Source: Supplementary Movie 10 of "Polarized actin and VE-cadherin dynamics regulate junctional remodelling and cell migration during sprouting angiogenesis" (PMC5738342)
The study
The authors culture human umbilical vein endothelial cells (HUVECs) as confluent layers, treat them with the growth factor VEGF and various inhibitors, and film cell shape, cytoskeleton, cell junctions and movement.

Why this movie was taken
It is part of the section on microtubules. HUVECs express β5-tubulin-EGFP (green), which labels microtubules, and were filmed by spinning disc confocal microscopy. After a title card, the final layout has three labelled panels: left, control conditions; middle, VEGF stimulation (50 ng/ml in the paper); right, nocodazole, a microtubule polymerisation inhibitor (50 ng/ml in the paper), added 24 h after VEGF. Each panel has its own hh:mm clock; the last readings are 01:30, 19:21 and 10:00, so the panels do not cover equal times. The zero point of the right-hand clock is not stated. The frame interval is not given. Scale bars 30 µm. The file has verbal annotation, and other cards or close-ups may appear.

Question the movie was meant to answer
How do microtubules, cell shape and cell movement behave under control conditions, with VEGF, and when nocodazole is added after VEGF?

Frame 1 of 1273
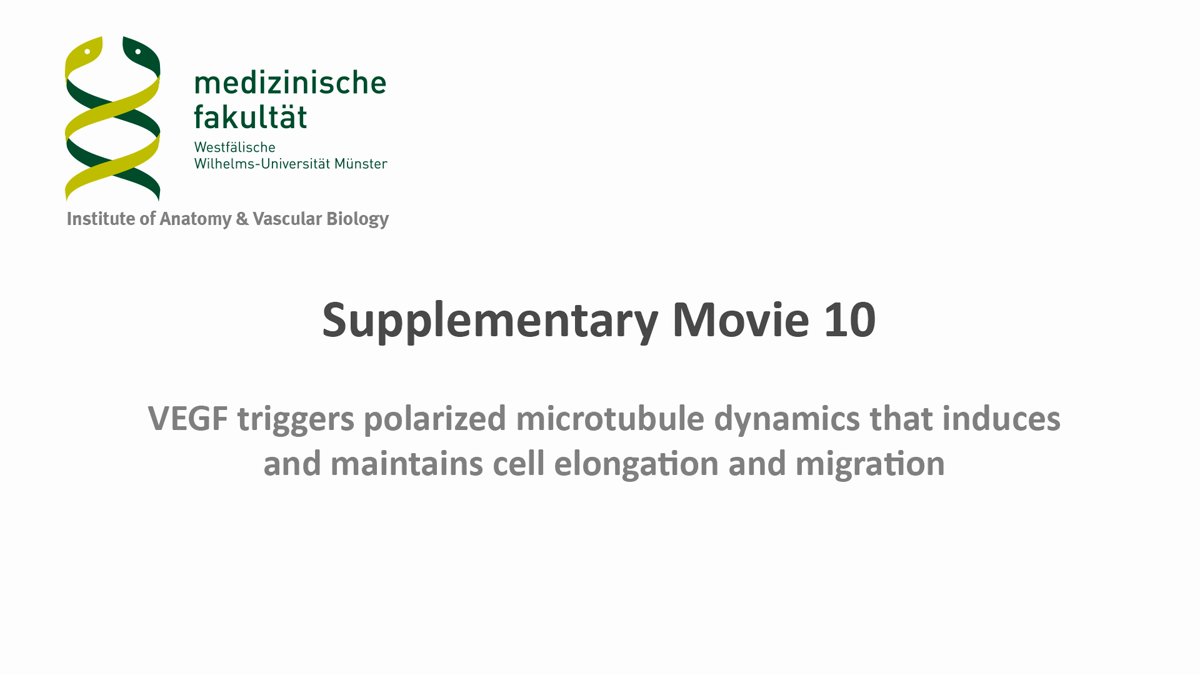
The system is a confluent layer of human umbilical vein endothelial cells, the cell type that lines vessels and rearranges during sprouting. Each cell is held to its neighbours by VE-cadherin junctions backed by actin, while microtubules, built from α/β-tubulin dimers, typically radiate from around the centrosome and Golgi toward the cell edge. Their plus ends constantly grow and shrink, and they carry vesicles and help tune Rho-family GTPase signalling, so a biased array can favour protrusion at one end of a cell. In other work, VEGF acting through VEGFR2 loosens junctions, remodels actin and makes endothelial cells elongate and migrate.

Here β5-tubulin-EGFP incorporates into the polymer, so the cells' own microtubules can be followed. The experiment compares unstimulated cells with VEGF-treated ones, then adds nocodazole, which binds tubulin and blocks polymerisation, after 24 h of VEGF. That last step asks whether cells already elongated still need microtubules to keep their shape and movement; it cannot by itself show what starts elongation.

No cells are visible yet, so their state is unknown. This frame is a title card stating the authors' conclusion, that VEGF-triggered polarised microtubule dynamics induce and maintain elongation and migration, which the coming frames must support.

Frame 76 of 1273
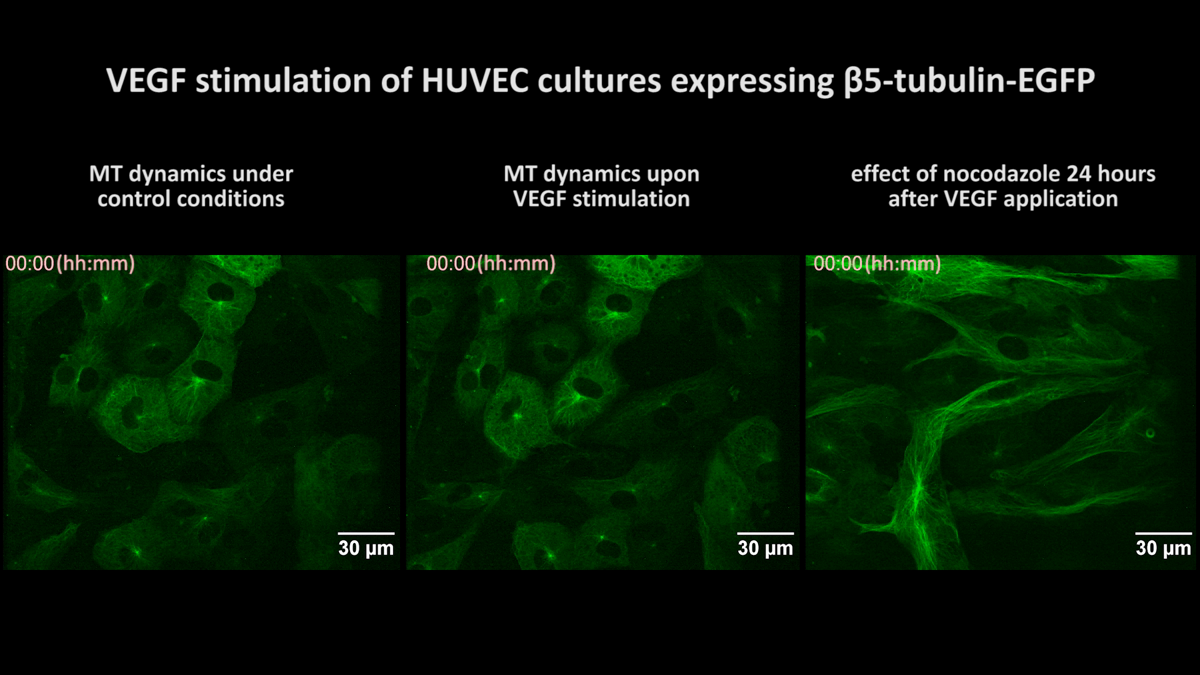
At the start of the recordings, most control cells hold the compact, polygonal shape of a resting endothelial layer. Their microtubules spread in many directions from a bright focus beside the dark, tubulin-excluding nucleus, most likely the centrosome, so no end of these cells is clearly favoured. A few cells below the central pair already taper, with microtubules running into one pointed end, so some polarity exists without VEGF. The VEGF panel opens on what look like the same cells, slightly shifted and reshaped, so it is probably the same field followed before and after VEGF, with each cell its own control. Dark areas between labelled cells probably hold neighbours with little β5-tubulin-EGFP, not gaps.

The cells in the nocodazole panel are already long and tapered, with microtubules gathered into dense bundles along the long axis. That fits a day of VEGF, though this appears to be a different field, so their earlier shape is unknown. Their polymer is still intact, so nocodazole has had no evident effect yet. All clocks read 00:00; dynamics and migration cannot yet be judged.

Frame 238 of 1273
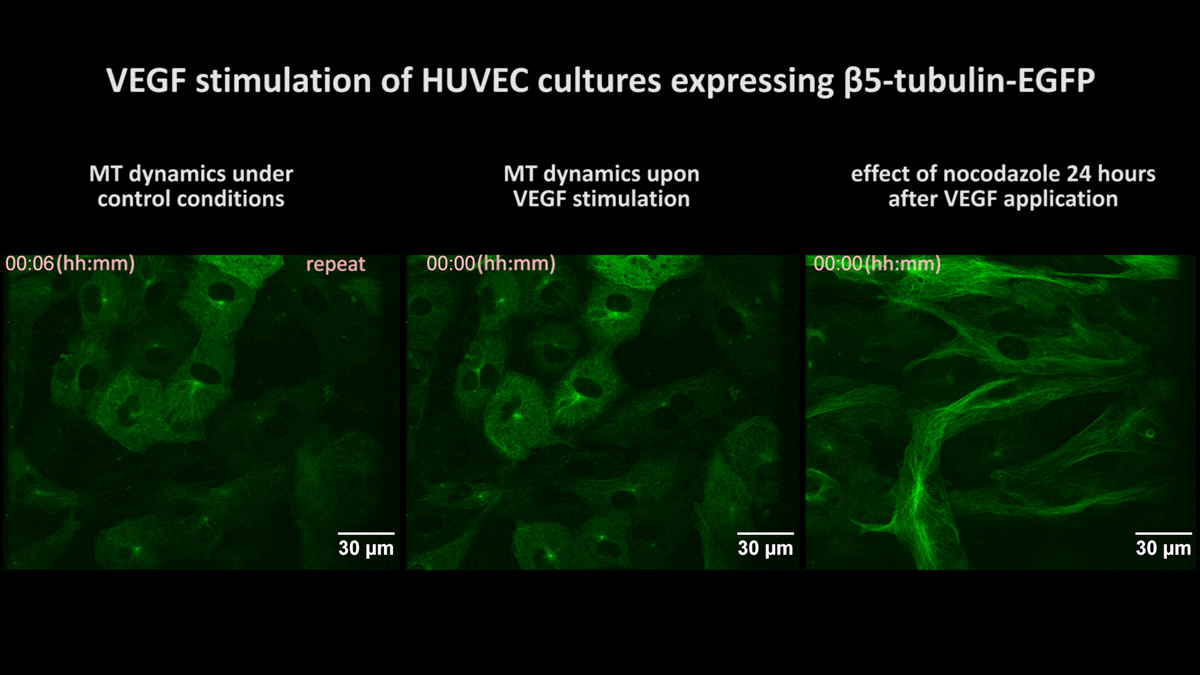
Over about 80 minutes without VEGF, the control cells keep remodelling their edges and shift past one another, but none turns into a new spindle. In the bright central pair, the two cells start in broad contact; by 00:15 a dark cleft separates them and one has narrowed, then it spreads and the cleft almost closes by 00:57–01:06, only to reopen by 01:21. Small, reversible protrusions and retractions at junctions would produce this, though without a junction marker the cleft could be a real gap or a poorly labelled neighbour.

The layer is not at rest. The nuclei of the central pair both move about 13 µm one way, those of two tapered cells below move about 17–20 µm roughly the opposite way, and others stay within 5 µm, so this is local crawling, not stage drift. A confluent endothelium can therefore rearrange slowly without added VEGF.

The microtubules of the compact cells stay largely radial around the centrosome-like focus, so probably no direction is favoured persistently there. The focus brightens in some cells, which may reflect a focal shift. The clock readings suggest roughly 3-minute sampling, probably too slow to track individual plus ends.

By 01:21 these cells closely match the opening of the VEGF panel, strengthening the before-and-after reading. The control recording is now replaying, so the restored contact is not re-adhesion; the other two recordings have not started.

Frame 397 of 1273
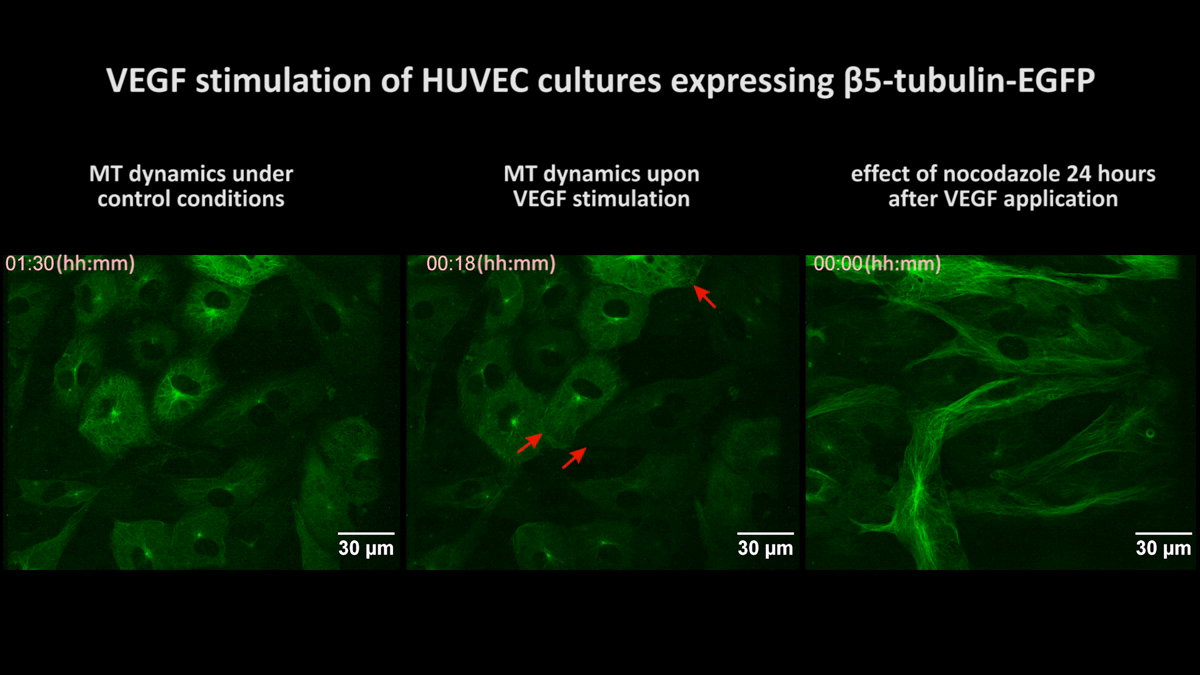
Within 18 minutes of the VEGF recording, the central pair of cells spreads and closes the cleft between them. The right-hand cell pushes its sheet roughly 10 µm farther from its nucleus on the side facing away from the upper cells, and fine microtubules reach into this new area. The authors' arrows mark this region and an edge of the bright upper cell. Nuclei stay nearly in place, so this is protrusion without migration or lasting elongation. In other work, VEGFR2 signalling activates Rac and Arp2/3-driven actin within minutes; microtubules probably grow into such lamellae and may help stabilise them, but actin is unlabelled here.

The centrosomal asters look fainter, perhaps because the cells flattened or focus shifted. Caution is needed: the same pair was similarly spread early in the control, and closed and reopened its cleft there, so one early protrusion cannot be credited to VEGF alone; persistence will be the test.

The control replay ended at 01:30 with the central cells still compact and their microtubules radial, though several nuclei had shifted by 13–20 µm. The nocodazole recording has not started.

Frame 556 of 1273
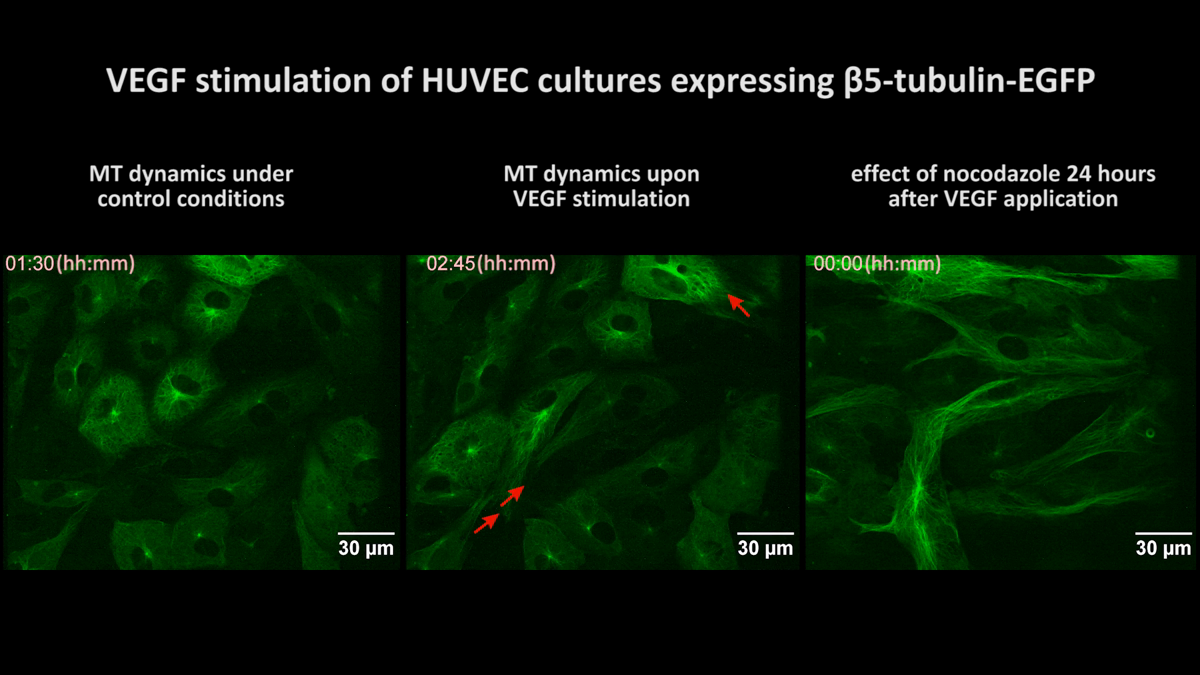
The right-hand cell of the central pair now polarises and starts to migrate. By 00:42–01:09 it sends a long protrusion away from the upper cells, and its microtubules change from a radial aster into a fan running into that protrusion. From about 01:30 the nucleus follows, moving about 20 µm by 02:45, while the rear tapers and the microtubules tighten into parallel bundles. The bright focus lies on the nucleus's protruding side, as expected if the centrosome faces the direction of travel. The bright upper cell likewise extends microtubules toward its marked edge and advances.

The left partner travels too: its nucleus shifts about 25 µm in the same general direction while the cell stays broad with a radial array. Aligned microtubules are thus not needed for every displacement, and neighbours may push or pull one another along.

Over a matched 90 minutes, the bright central pair made no such lasting fan without VEGF. Travel is weaker evidence, because control nuclei also shifted 13–20 µm and the right-hand nucleus starts moving only as the matched window ends. Aligned microtubules probably favour delivery and Rac activity at one end, but a cell narrowed by actin could also align them passively; order alone cannot decide. The control panel is frozen and nocodazole has not started.

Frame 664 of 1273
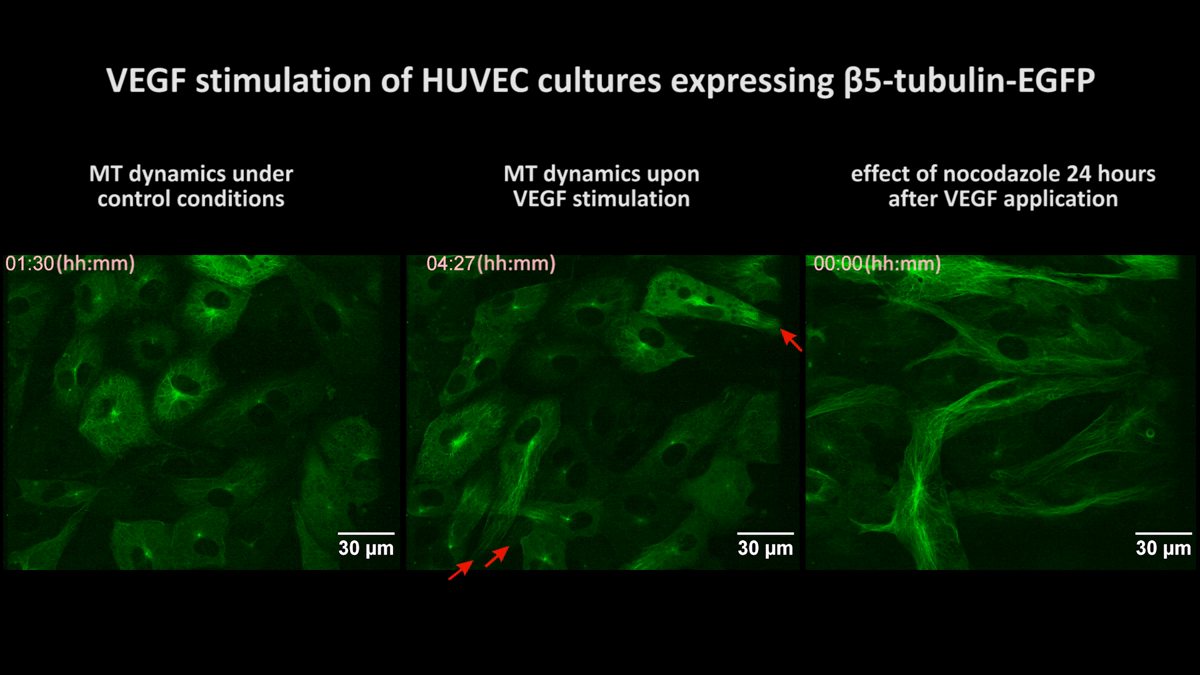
The polarised state holds and spreads to more cells over the next 100 minutes of VEGF. The right-hand cell of the central pair pushes its front about 30 µm farther, past a neighbour's crosswise process, and ends in thin microtubule-filled prongs. Its nucleus follows by about 17 µm and its rear is drawn in by about 25 µm, so the whole cell travels, lengthening by only about 10 µm; rear retraction probably needs actomyosin as much as the front needs microtubules. The bright upper cell changes from a broad sheet to a wedge, its microtubules converging into bundles toward the advancing tip.

The left partner, which travelled while broad, now slows; by 04:27 it has narrowed and its microtubules largely follow its long axis. The cell below the upper one also grows a pointed corner, keeping its aster. Such staggered responses probably reflect local neighbour contacts and differing VEGFR2 signalling.

Microtubules persistently filling the front fit a role in sustaining it, but remain correlative. The control stopped at 01:30, so time in culture is no longer matched. Nocodazole has not started.

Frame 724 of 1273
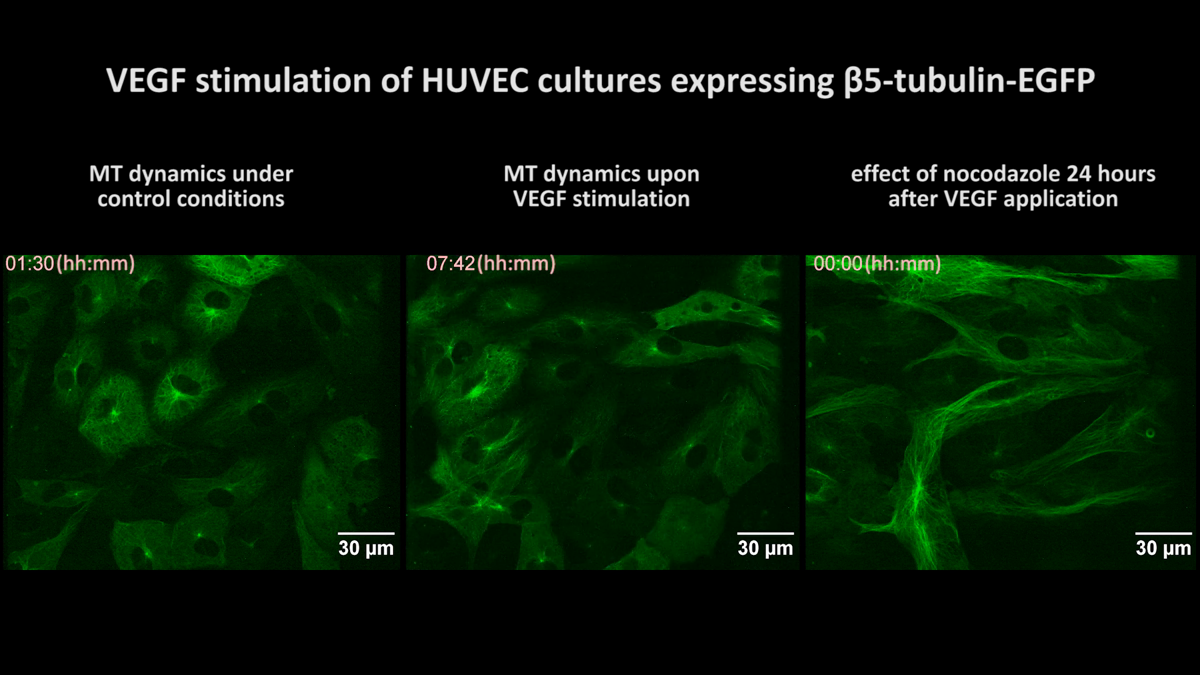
The first polarised cell now stops, while others keep moving in quite different shapes. The right-hand cell of the original pair carries its nucleus about 35 µm farther until about 06:00, then stalls: the nucleus turns crosswise and shifts less than 5 µm by 07:42, the long front thins to a tail, and a microtubule fan opens on the cell's opposite side. A front held for hours is thus not a fixed polarity. The left partner's narrowing does not last either: by 07:42 it is broad again, with coarse, curved bundles, yet it has moved roughly 30 µm opposite to its former neighbour. Elongation and displacement can therefore separate.

The upper bright cell collapses from a wedge into a thin spindle as its rear narrows and advances only about 5 µm; its tip is at the field's edge, so its true length is unknown. The cell beneath extends its pointed corner while its nucleus moves less than 10 µm. Another process enters from the field's edge by 05:57 and meets that corner by 06:39, so the long process seen there afterwards is probably two cells overlapping. The centrosome-like focus stays on the far side of the nucleus from the corner. In other work, endothelial cells polarise without centrosomes but need CAMSAP2-stabilised, non-centrosomal microtubules (PMC5898915), a possible explanation.

Faster playback exaggerates the later speed. Nocodazole has not started.

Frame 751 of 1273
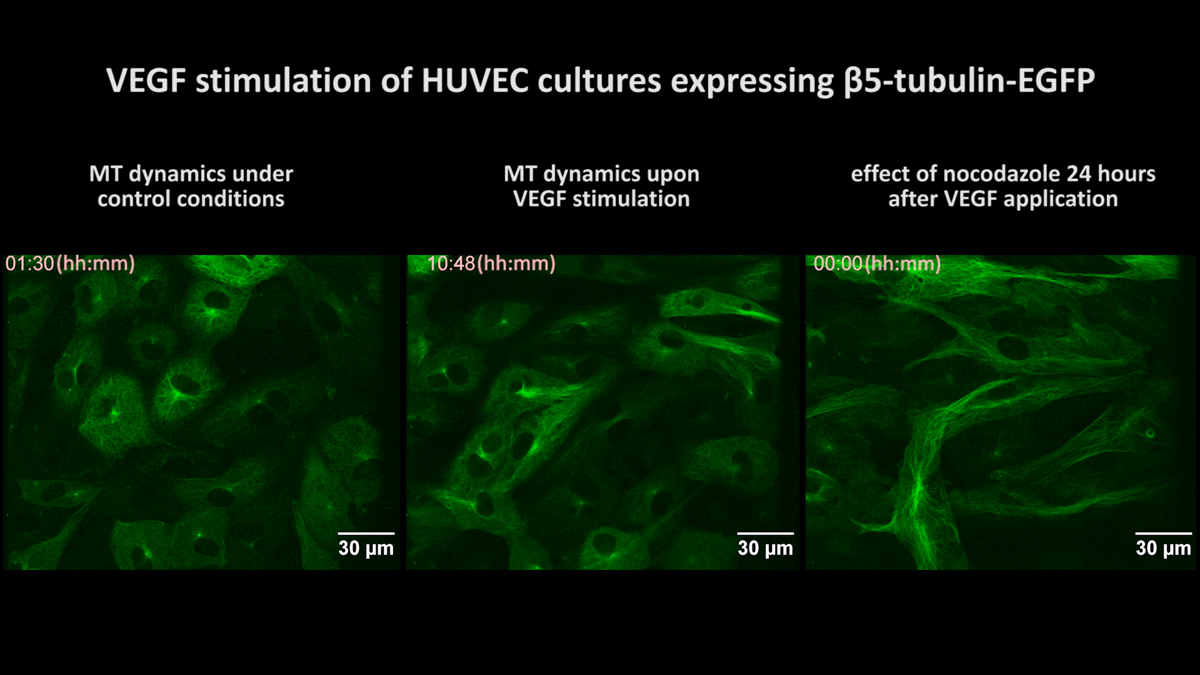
Both cells of the original pair now take new directions, showing that polarity under VEGF can be lost and rebuilt. The right-hand cell, probably the one with the dark oval nucleus below its partner, reverses: by 08:42 its microtubules form a tight bundle pointing opposite to its earlier protrusion, and by 10:48 its nucleus has moved about 30 µm back that way. The left partner turns. From 08:21 to 09:03 its coarse bundles give way to a radial aster around a bright, thick focus. By 09:24 it forms a corner on the side its neighbour now points to, and by 10:48 its microtubules run from the focus into that tip as a tight bundle. The focus shifts about 25 µm that way and lies on the nucleus's leading side, so here the centrosome probably does face forward. The corner appears before the tight bundle, so bundling may reinforce an axis that actin or neighbours have already set.

The two cells lie aligned by 10:48. Because the right-hand cell reoriented first, it may have guided its partner by pulling through shared junctions.

Beneath the upper spindle, the overlapping processes fill with long, curved microtubules while the nucleus there barely moves. Nocodazole has not started.

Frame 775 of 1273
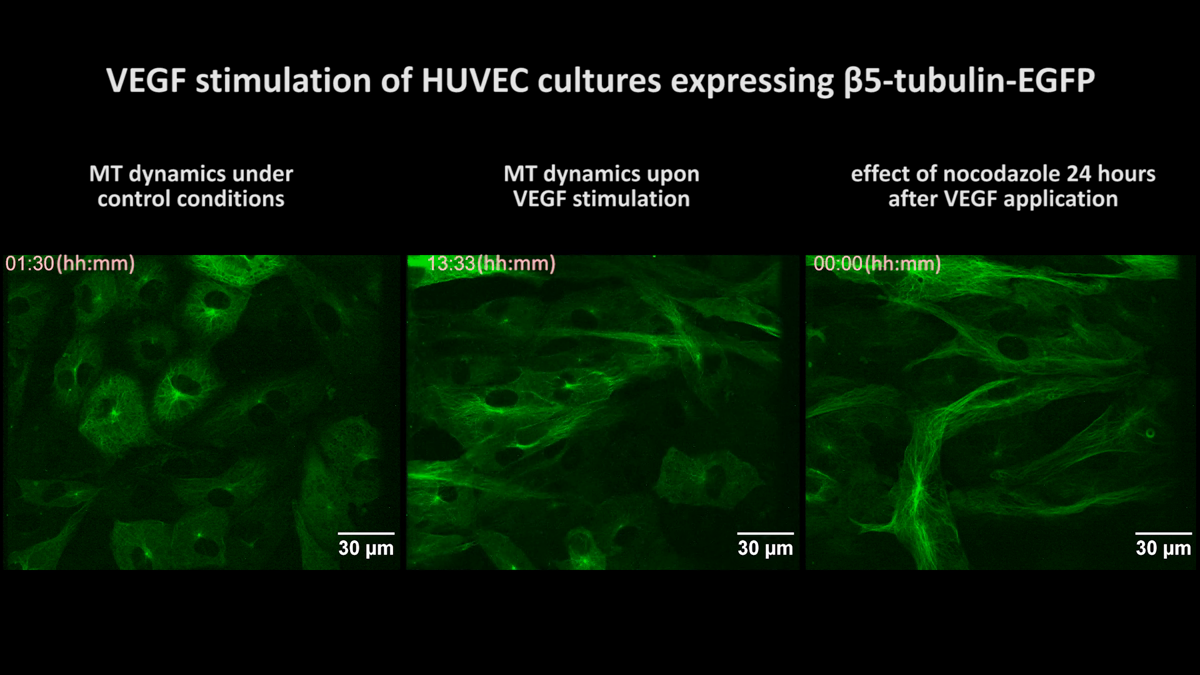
The recently repolarised left partner now turns its new axis into travel. Its microtubule bundles keep pointing into the same tip from 10:48 onward, and its bright focus advances about 20–25 µm that way, steadily, by 13:33. This agrees with the earlier idea that bundles help maintain an axis once it is set.

Its neighbours reorganise too. The former right-hand cell beside it, with the oval nucleus, gathers microtubules into a fan toward its opposite end by 12:51–13:12, a further change of axis, and the cell below forms a bundled process by 13:12. By 13:33 the group has gone from a compact cluster to spindles sharing roughly one long axis, with long processes entering from the field's edge and crossing the cell beneath the upper spindle. Those processes come into view between 12:30 and 12:51, so quickly that a shift of focus may contribute. Shared alignment probably reflects junctional pulling and crowding as well as VEGF signalling within each cell.

The response remains patchy: the dim cell farther along stays broad, polygonal and nearly in place, and small cells above keep asters. Nocodazole has not started.

